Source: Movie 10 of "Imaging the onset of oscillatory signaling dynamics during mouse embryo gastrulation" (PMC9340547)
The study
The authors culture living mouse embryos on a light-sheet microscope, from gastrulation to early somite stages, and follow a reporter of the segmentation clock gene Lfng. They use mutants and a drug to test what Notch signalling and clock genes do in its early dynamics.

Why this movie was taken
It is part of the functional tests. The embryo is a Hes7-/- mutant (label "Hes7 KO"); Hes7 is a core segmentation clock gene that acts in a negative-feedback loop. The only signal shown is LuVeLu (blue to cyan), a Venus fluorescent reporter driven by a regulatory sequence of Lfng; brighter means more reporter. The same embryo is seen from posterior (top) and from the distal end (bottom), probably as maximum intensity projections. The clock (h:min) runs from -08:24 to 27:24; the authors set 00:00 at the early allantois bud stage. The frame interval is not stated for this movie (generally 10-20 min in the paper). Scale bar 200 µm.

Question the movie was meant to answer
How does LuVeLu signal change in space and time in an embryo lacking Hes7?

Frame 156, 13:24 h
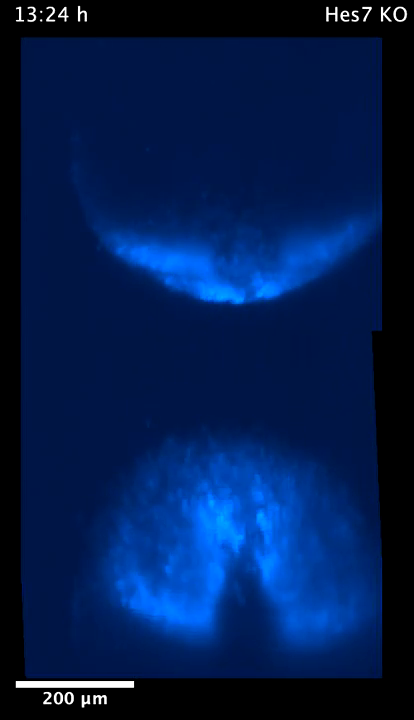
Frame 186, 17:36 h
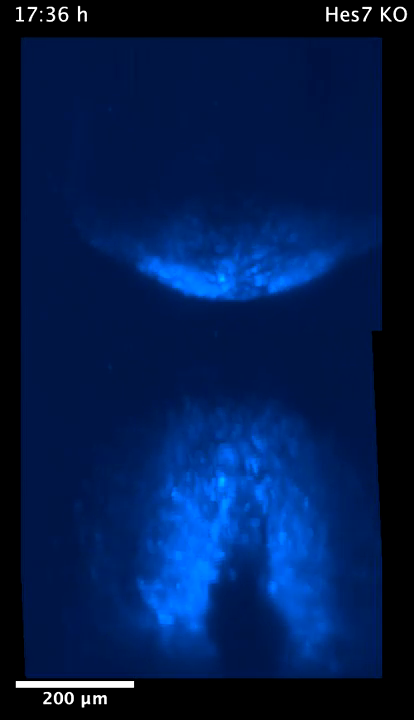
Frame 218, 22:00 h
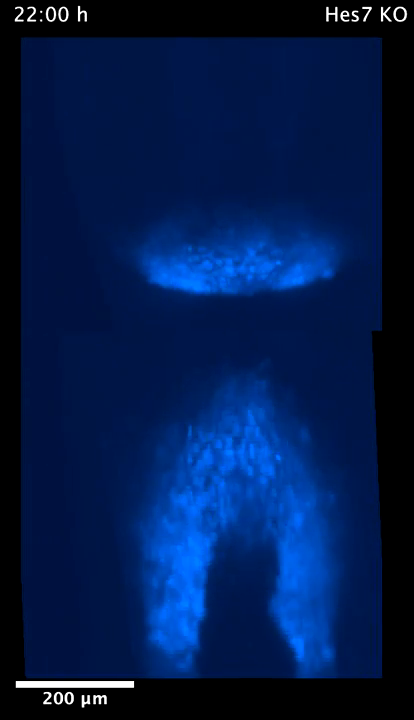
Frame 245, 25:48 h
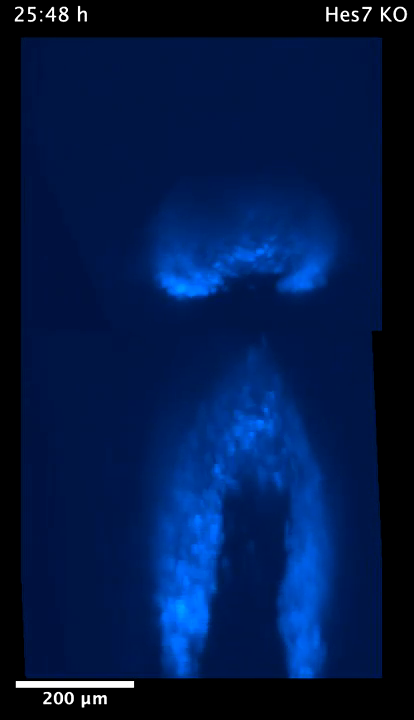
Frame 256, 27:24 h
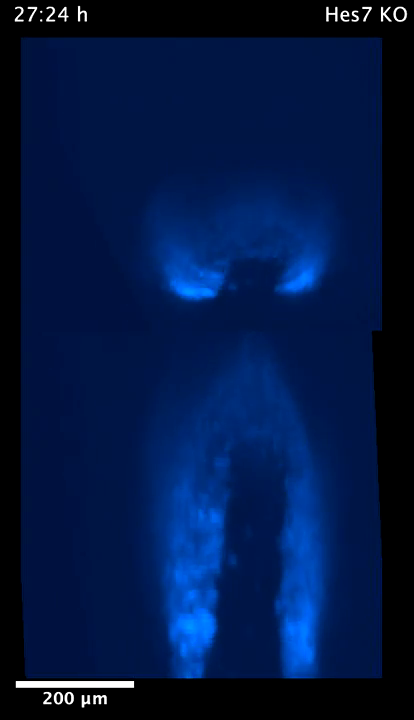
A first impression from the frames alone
Coordinated late posterior shutdown of Lfng without Hes7. Seen: after about 25:12 the discrete bright cells of the streak and arch dim together, leaving only a faint haze by 27:24. The posterior columns also fade, while the anterior columns keep their signal. Both views show the loss, so it is not only a change of viewing angle. Known: Hes7-null presomitic mesoderm is expected to keep Lfng on persistently. Inference: another brake or a falling shared input can switch off a whole posterior population. This could be half of a slow residual cycle, a lasting change in posterior progenitors, or declining health in culture. Sinking of the tissue as it folds could contribute.

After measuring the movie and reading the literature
Late fading of streak signal without Hes7
In one cultured mouse embryo lacking the clock gene Hes7, glowing cells at the tail end lose their signal over about two hours while cells further forward do not, but this single ending cannot tell a true gene switch-off from tissue movement, lost light, normal ageing or light damage.

What would settle the cause is missing: this mutant embryo carries no constitutive label, no second Hes7-/- movie runs this late, and imaging stops before any recovery. The finding rests on one event in 1 of 1 mutant movie.

The embryo lacks Hes7, the repressor that normally turns Lfng down in each clock cycle. Its streak and posterior arch, still full of separate bright cells at 25:12, fade to haze by 27:24. The loss of light is real. Arch brightness falls from 256 to 85 display units between 24:48 and 27:12 and cell-scale texture nearly vanishes, while the anterior columns stay bright or rise and background holds. Bleaching, laser or display changes would not spare the front. In-plane blurring of an earlier frame leaves the arch at 217-244, so that fails too.

Two corrections apply. The posterior columns do not fade together: the left dims late, the right had dimmed before 25 h. And a dark midline gap moves backwards throughout, from row 562 at 20 h to row 450 at 27.2 h. Part of the loss is that gap. But the brightest arch row, not yet reached by it, falls from 279 to 88, so arch cells also dim.

A similar gap opens in normal Movie 4, where LuVeLu at one midline row falls from 183 to 80 while the nuclear label holds. That fall starts from a transient peak, so it is imperfect support. Abrupt arch loss itself is absent there and in the four embryos of Movie 3; Movie 5 ends too early, and Movies 7 and 9 lose tissue from the field. This counts against an ordinary stage effect.

My best guess, under even odds, is gap advance plus a late stage- or culture-related decline. LuVeLu imaging is reported to harm posterior axis growth, and an oxygen change abruptly raised the reporter in two Hes7-/- samples. A true Hes7-independent switch-off is possible; the early pulse already falls without Hes7. Lost light also remains possible: haze grows as tissue folds, and both views may come from one stack, as stated for Movie 4. A slow cycle would need a second rise, which was not filmed.

The paper reports a pulse and then no oscillations in six of six mutants, plotting to 20 h. The late loss is neither plotted nor, in the passages read, discussed. I found no equivalent elsewhere, but read the other papers only in part. It is a lead of modest interest; a nuclear label in the mutant would separate lost reporter from lost light.

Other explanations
1. Regulated Hes7-independent switch-off of Lfng in streak and caudal cells, about 25%. For: loss confined to the posterior, arch dims ahead of the gap, cell width hardly changes until about 26:24. Against: one embryo, one event, only 1 of 2 posterior column ends fades with it; no constitutive label. 
2. Optical attenuation or sinking of the arch, about 20%. For: haze grows (posterior-view haze median 26 at 24 h to 48 at 27.2 h), feature width increases after 26:48, posterior tissue folds from 24 h. The supplement says the Movie 4 distal view comes from the same stack as the posterior view; if Movie 10 was made likewise, agreement of the two views is not independent evidence. Against: in-plane blur does not reproduce the fall. Depth attenuation was not tested. 
3. Slow residual cycle, about 5%. For: arch p90 rose 191 to 256 over 7 h and then fell. Against: one rise and fall only; no oscillations in 6/6 Hes7-/- embryos in the paper. 
4. Global bleaching, laser or display change, about 5%: contradicted by anterior columns and steady background.

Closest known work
Nearest: PMC9340547 (source, opened): Hes7-/- pulse and its decline (6/6), then no waves, plotted to 20 h. Left as new: only the loss at 25:12-27:24 in one embryo. 
PMC2739441 (opened, first Hes7 passages only, output truncated): Hes7-/- embryos form irregular somites, taken as possible residual periodic activity; nothing on a streak shutdown in what I read. 
PMC2680047 (opened, Hes7 passages): Hes7 periodically represses Lfng and itself; Sprouty4 does not oscillate in Hes7-null embryos. 
PMC2776510 (opened, tail bud passages): axial differences in the need for Lfng; no Hes7-null timing seen. 
PMC7717904 (opened, search terms gave no match). 
Others appeared only as search results. Persistent Lfng in Hes7-null PSM is established knowledge not verified here.

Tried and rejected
Global gain or bleaching: rejected, background steady and anterior columns do not fade. Duplicate frames: present (257 frames, 180 unique), removed. In-plane blur as sole cause: simulated, does not give the amplitude loss; depth attenuation untested. Gap advance as sole cause: rejected, the brightest arch row dims before the gap arrives. Both posterior columns fading together: rejected, 1 of 2. Two-view independence: cannot be relied on. The first Movie 4 script ran out of memory and was rerun. Late declines in Movies 7 and 9 are too affected by cropping to use as support.

